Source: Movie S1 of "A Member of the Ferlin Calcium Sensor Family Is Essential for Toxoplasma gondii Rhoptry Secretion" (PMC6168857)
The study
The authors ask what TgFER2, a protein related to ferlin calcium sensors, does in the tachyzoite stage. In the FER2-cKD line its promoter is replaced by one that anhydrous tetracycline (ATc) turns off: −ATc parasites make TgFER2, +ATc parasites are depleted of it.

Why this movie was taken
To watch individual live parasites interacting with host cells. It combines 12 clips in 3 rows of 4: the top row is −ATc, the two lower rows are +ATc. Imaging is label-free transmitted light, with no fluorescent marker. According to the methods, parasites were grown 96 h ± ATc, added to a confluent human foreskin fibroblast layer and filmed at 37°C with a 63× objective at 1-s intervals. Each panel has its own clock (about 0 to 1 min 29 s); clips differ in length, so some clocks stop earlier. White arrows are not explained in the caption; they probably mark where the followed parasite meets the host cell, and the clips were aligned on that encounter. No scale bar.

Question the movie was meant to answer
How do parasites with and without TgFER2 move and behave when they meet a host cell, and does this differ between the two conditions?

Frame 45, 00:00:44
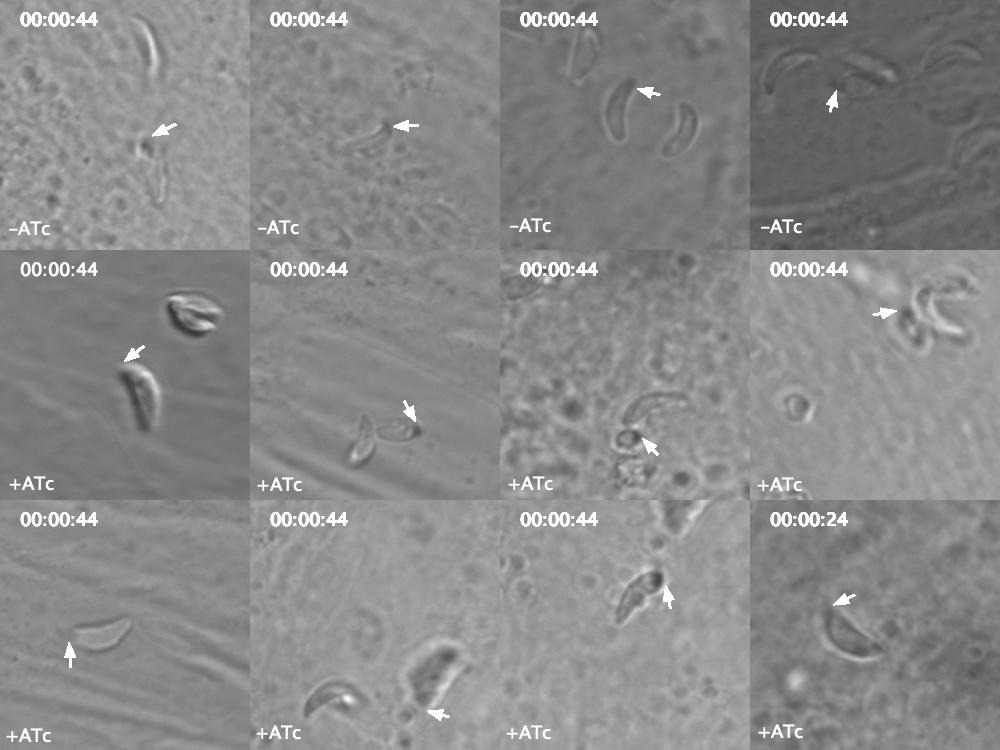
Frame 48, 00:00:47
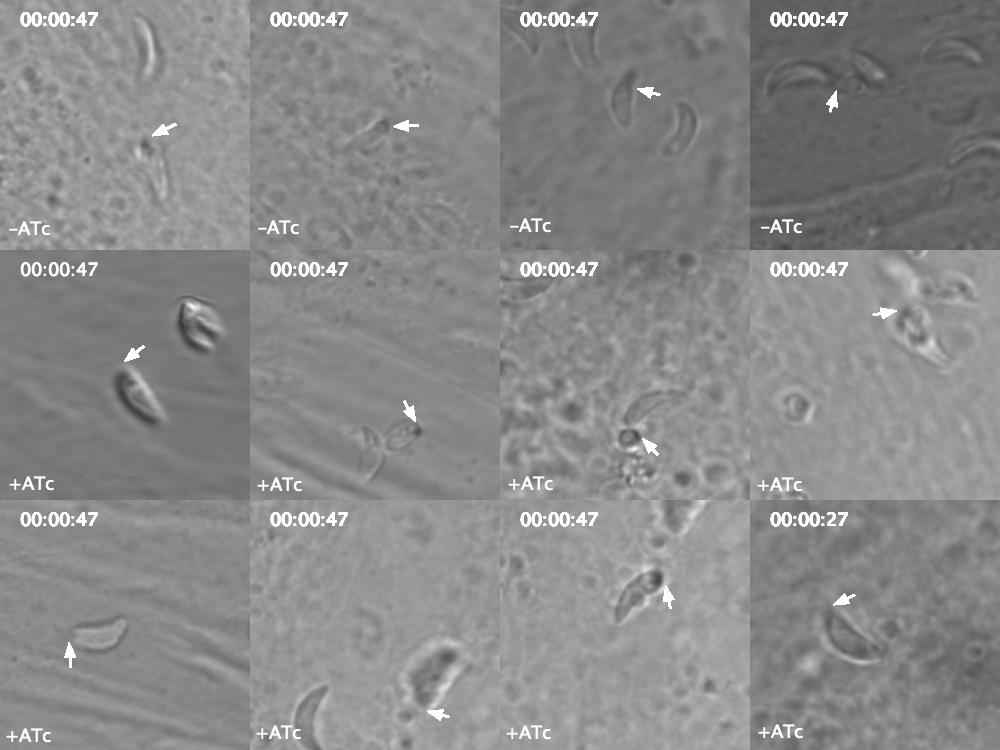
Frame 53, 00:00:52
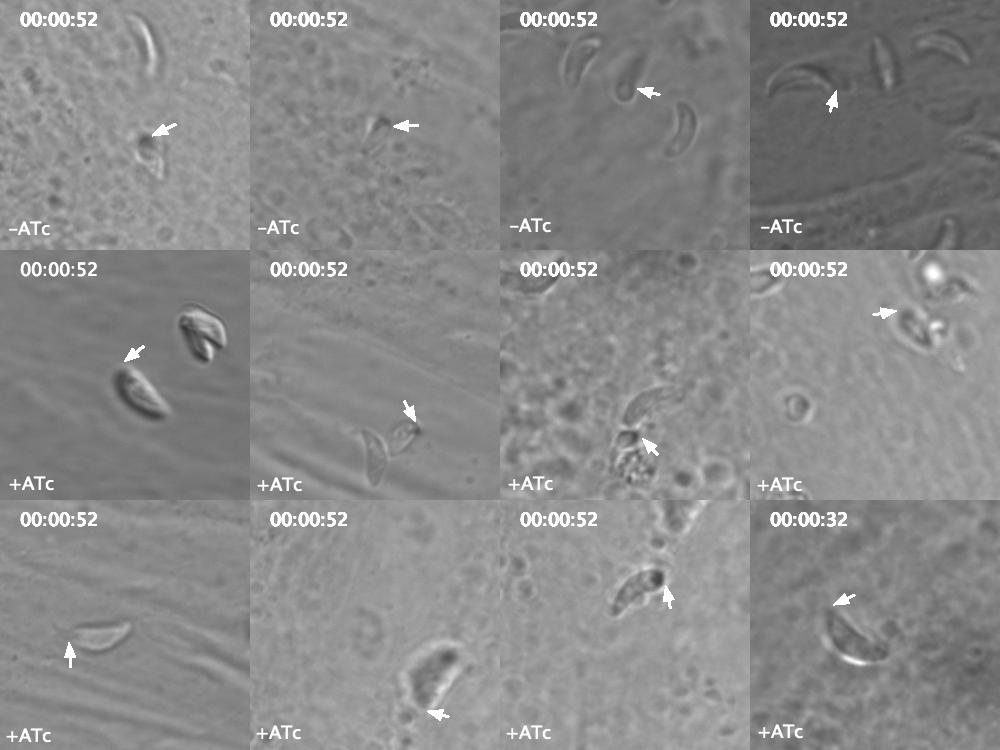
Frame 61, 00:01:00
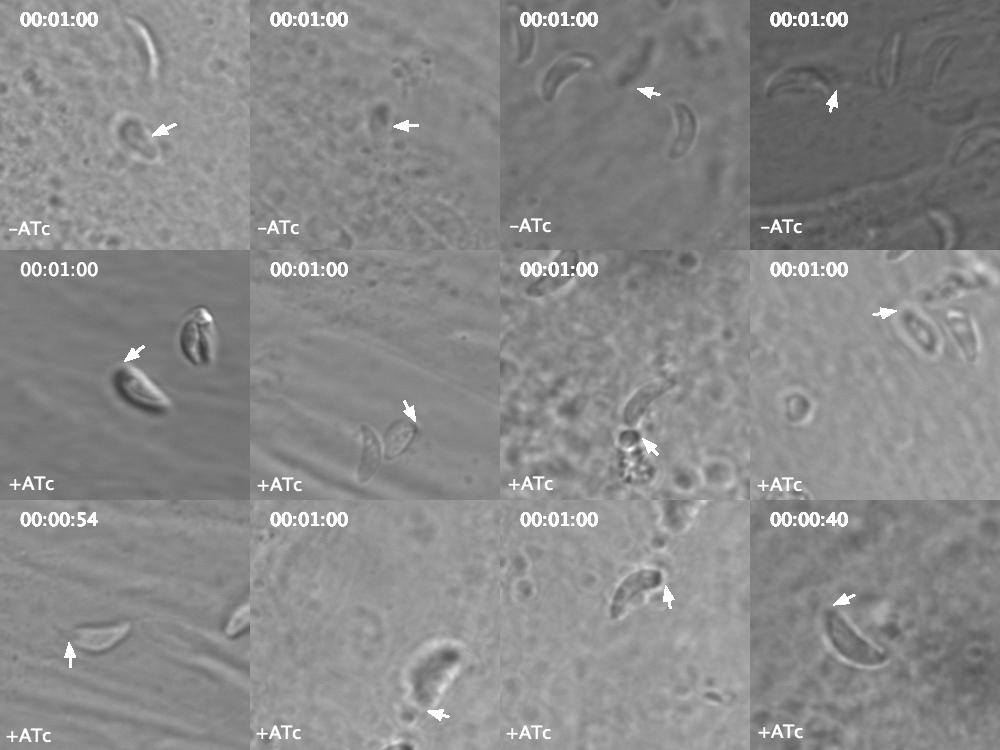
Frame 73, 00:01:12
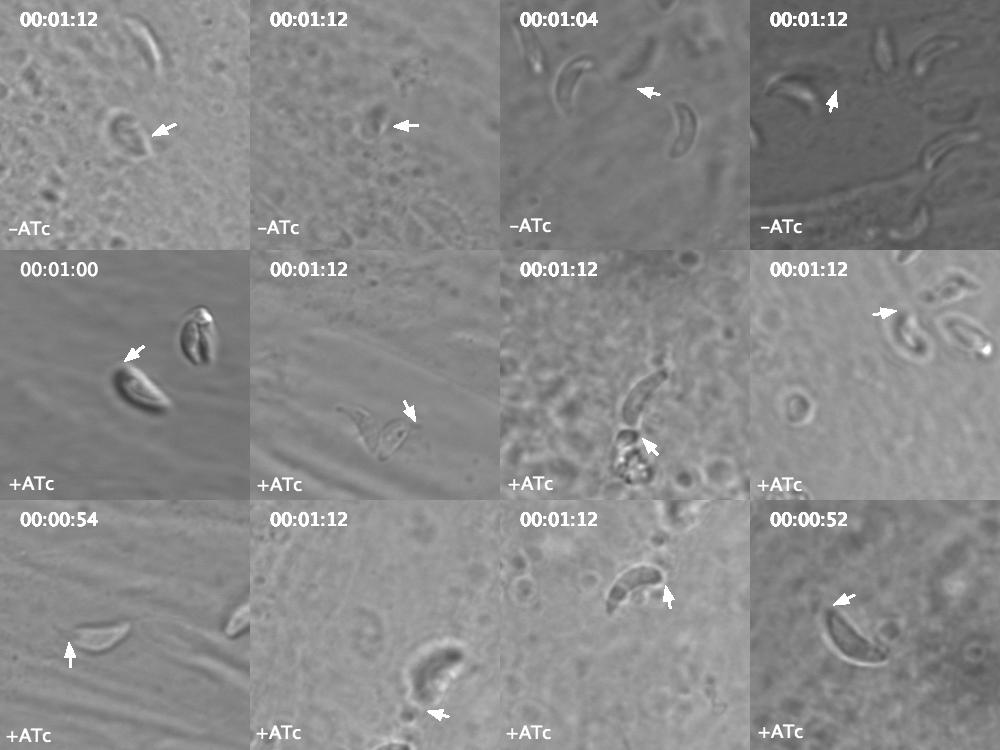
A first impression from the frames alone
TgFER2-depleted parasites approach and attach by one end but stall outside, while all four expressing parasites probably enter. Seen: at about 42-47 s, most followed parasites in both conditions have one end at the mark. In the −ATc clips the outside body then shortens toward a fixed point and is gone by about 54-56 s. Most +ATc bodies stay long and outside until their clip ends. Established: entry through a moving junction takes seconds and needs rhoptry proteins, while gliding needs secreted adhesins. Inference: the block lies after attachment and before penetration, most simply at rhoptry discharge or junction assembly, and not at the motor. This would separate two secretion steps that a ferlin could have served. Limits: the clips are selected, their lengths differ, and nothing marks inside from outside.

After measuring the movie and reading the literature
Parasites lacking TgFER2 dock but stay outside
In 12 chosen clips, the four Toxoplasma parasites making TgFER2 stop at a host cell and slide inside within about 10-15 seconds (one less clearly seen), while none of the eight depleted of it is seen to enter, which is what the source paper already reports and explains by failed rhoptry secretion.

What could not be tested comes first. The movie has no inside/outside marker, no second movie exists, and the clips were chosen by outcome: the caption says they were synchronized at 'invasion' for −ATc and 'engagement' for +ATc. The counts below are therefore descriptions of 12 cells, not rates.

A tachyzoite glides, lunges, touches the host with one end, pauses while rhoptries supply the junction, then slides in. Three of four expressing parasites show that last step clearly and the fourth probably. In the best case, (0,2), the rear edge moves from about y=138 to 92 px, up to the mark, between frames 46 and 58; in (0,0) the outside part shrinks from about 60 to 23 px in nine frames. The bodies then remain visible beyond the mark, so they are not 'gone' as first written.

None of eight depleted parasites shows this. Five are firm negatives; one is followed for only about 11 s, one is tilted into a ball and one is overlapped. Two form a dark tip that later fades.

Several measurements went against or did not help. Segmentation failed, patch correlation did not separate the groups, and motion after contact did not differ (p=0.37), since it also registers neighbours and swaying. Motion did fall after contact in 12 of 12 clips, so both groups stop. The difference rests on unblinded reading, hand-read edges and five usable kymographs.

The mechanism is not visible here, but the paper tests it. Fig. 6 plots these same 12 cells: both groups burst and pause, only controls move on. Micronemes secrete normally, motility is alike, egress and conoid extrusion are kept, and rhoptries are in place. Junctions are not detected, and evacuole-associated parasites drop from 90% to 42%. Invasion drops from 94% to 28%, while the ATc-treated parent stays at 88%. Against a simple, total block: 28% still invade, residual evacuoles remain, and adhesion under flow falls. A weak junction of the AMA1 kind is disfavoured because evacuoles without parasites do not rise.

Later papers agree that FER2 serves rhoptry exocytosis.

Verdict: the observation is real in these 12 clips and the interpretation is right, but it is the paper's own central result, plotted from this movie. The one detail beyond print is a second cell with the transient dark tip.

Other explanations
1. Selection: clips were aligned on invasion (−ATc) or engagement (+ATc) (caption), so 4/4 v 0/8 is built in and is no rate. True of the movie; as the sole cause of the effect about 2%, because Fig. 5B counts populations.

2. ATc toxicity or general sickness: against, the treated parent invades (93% v 88%), forms plaques (Fig. 2E) and adheres under flow (Fig. S5); depleted parasites egress and extrude conoids (Fig. S1). For, replication is slightly shifted to smaller vacuoles with ATc in one experiment (n=1, Fig. S1A). About 2%.

3. Weak adhesion or motor as main cause: for, flow adhesion falls. Against, fixed-cell attachment is normal (Fig. 5A), motility modes alike, impulse present (Fig. 6B), and motion peaks before contact in all 8 +ATc clips. A missing junction could itself lower flow adhesion. About 3%.

4. Discharge occurs but the junction is weak, as in AMA1 loss: for, only 31% of FER2-cKD evacuoles have a parasite. Against, total evacuoles fall to about 8 per field and those without a parasite do not rise, unlike AMA1-cKD (Fig. 7D). About 3%.

5. Tilt or focus imitates entry: happens in +ATc (1,2), but does not give the passage past the mark in (0,0) and (0,2). Under 1% overall.

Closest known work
PMC6168857 (opened): nearest; same movie, same finding, same explanation, already plotted. Left as new: only that the tip deformation shown for (2,2) also appears in (1,1).

PMC7999867 (opened at passages): same group's later paper; FER2 essential for rhoptry exocytosis, interacts with Nd proteins. No analysis of these contacts in the passages read.

PMC11601479 (preprint, opened at passages): FER2-depleted parasites perforate host membranes less. Same conclusion by host calcium transients.

PMC6731292 (opened at passages): RASP2 loss blocks rhoptry secretion and invasion; different protein; cites TgFER2.

PMC3567180 (opened at passages): DHHC7 loss blocks invasion but not egress; rhoptries untethered, unlike FER2.

PMC9670195, PMC10690463, PMC9218915, PMC2780294: seen only in search results; other rhoptry discharge factors or an inhibitor.

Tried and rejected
Automatic segmentation: failed, missing clear bodies in (0,2), (0,3), (2,3); its lengths are not used.

Rear-patch correlation and contrast against frame 46: did not separate the groups. High in the entering (0,1) (0.89 at frame 56, mostly background); low in non-entering (1,0) (0.20) and (2,2) (0.33), which pivoted.

Motion energy after contact: no group difference (p=0.37), so it does not reproduce the velocity difference of Fig. 6B. It measures any change in the window, including neighbours and swaying, not forward movement.

Kymographs: readable in five clips only, (0,0), (0,2), (1,0), (2,0), (2,3); those five agree with the visual scoring.

Forward velocity was not re-tracked.

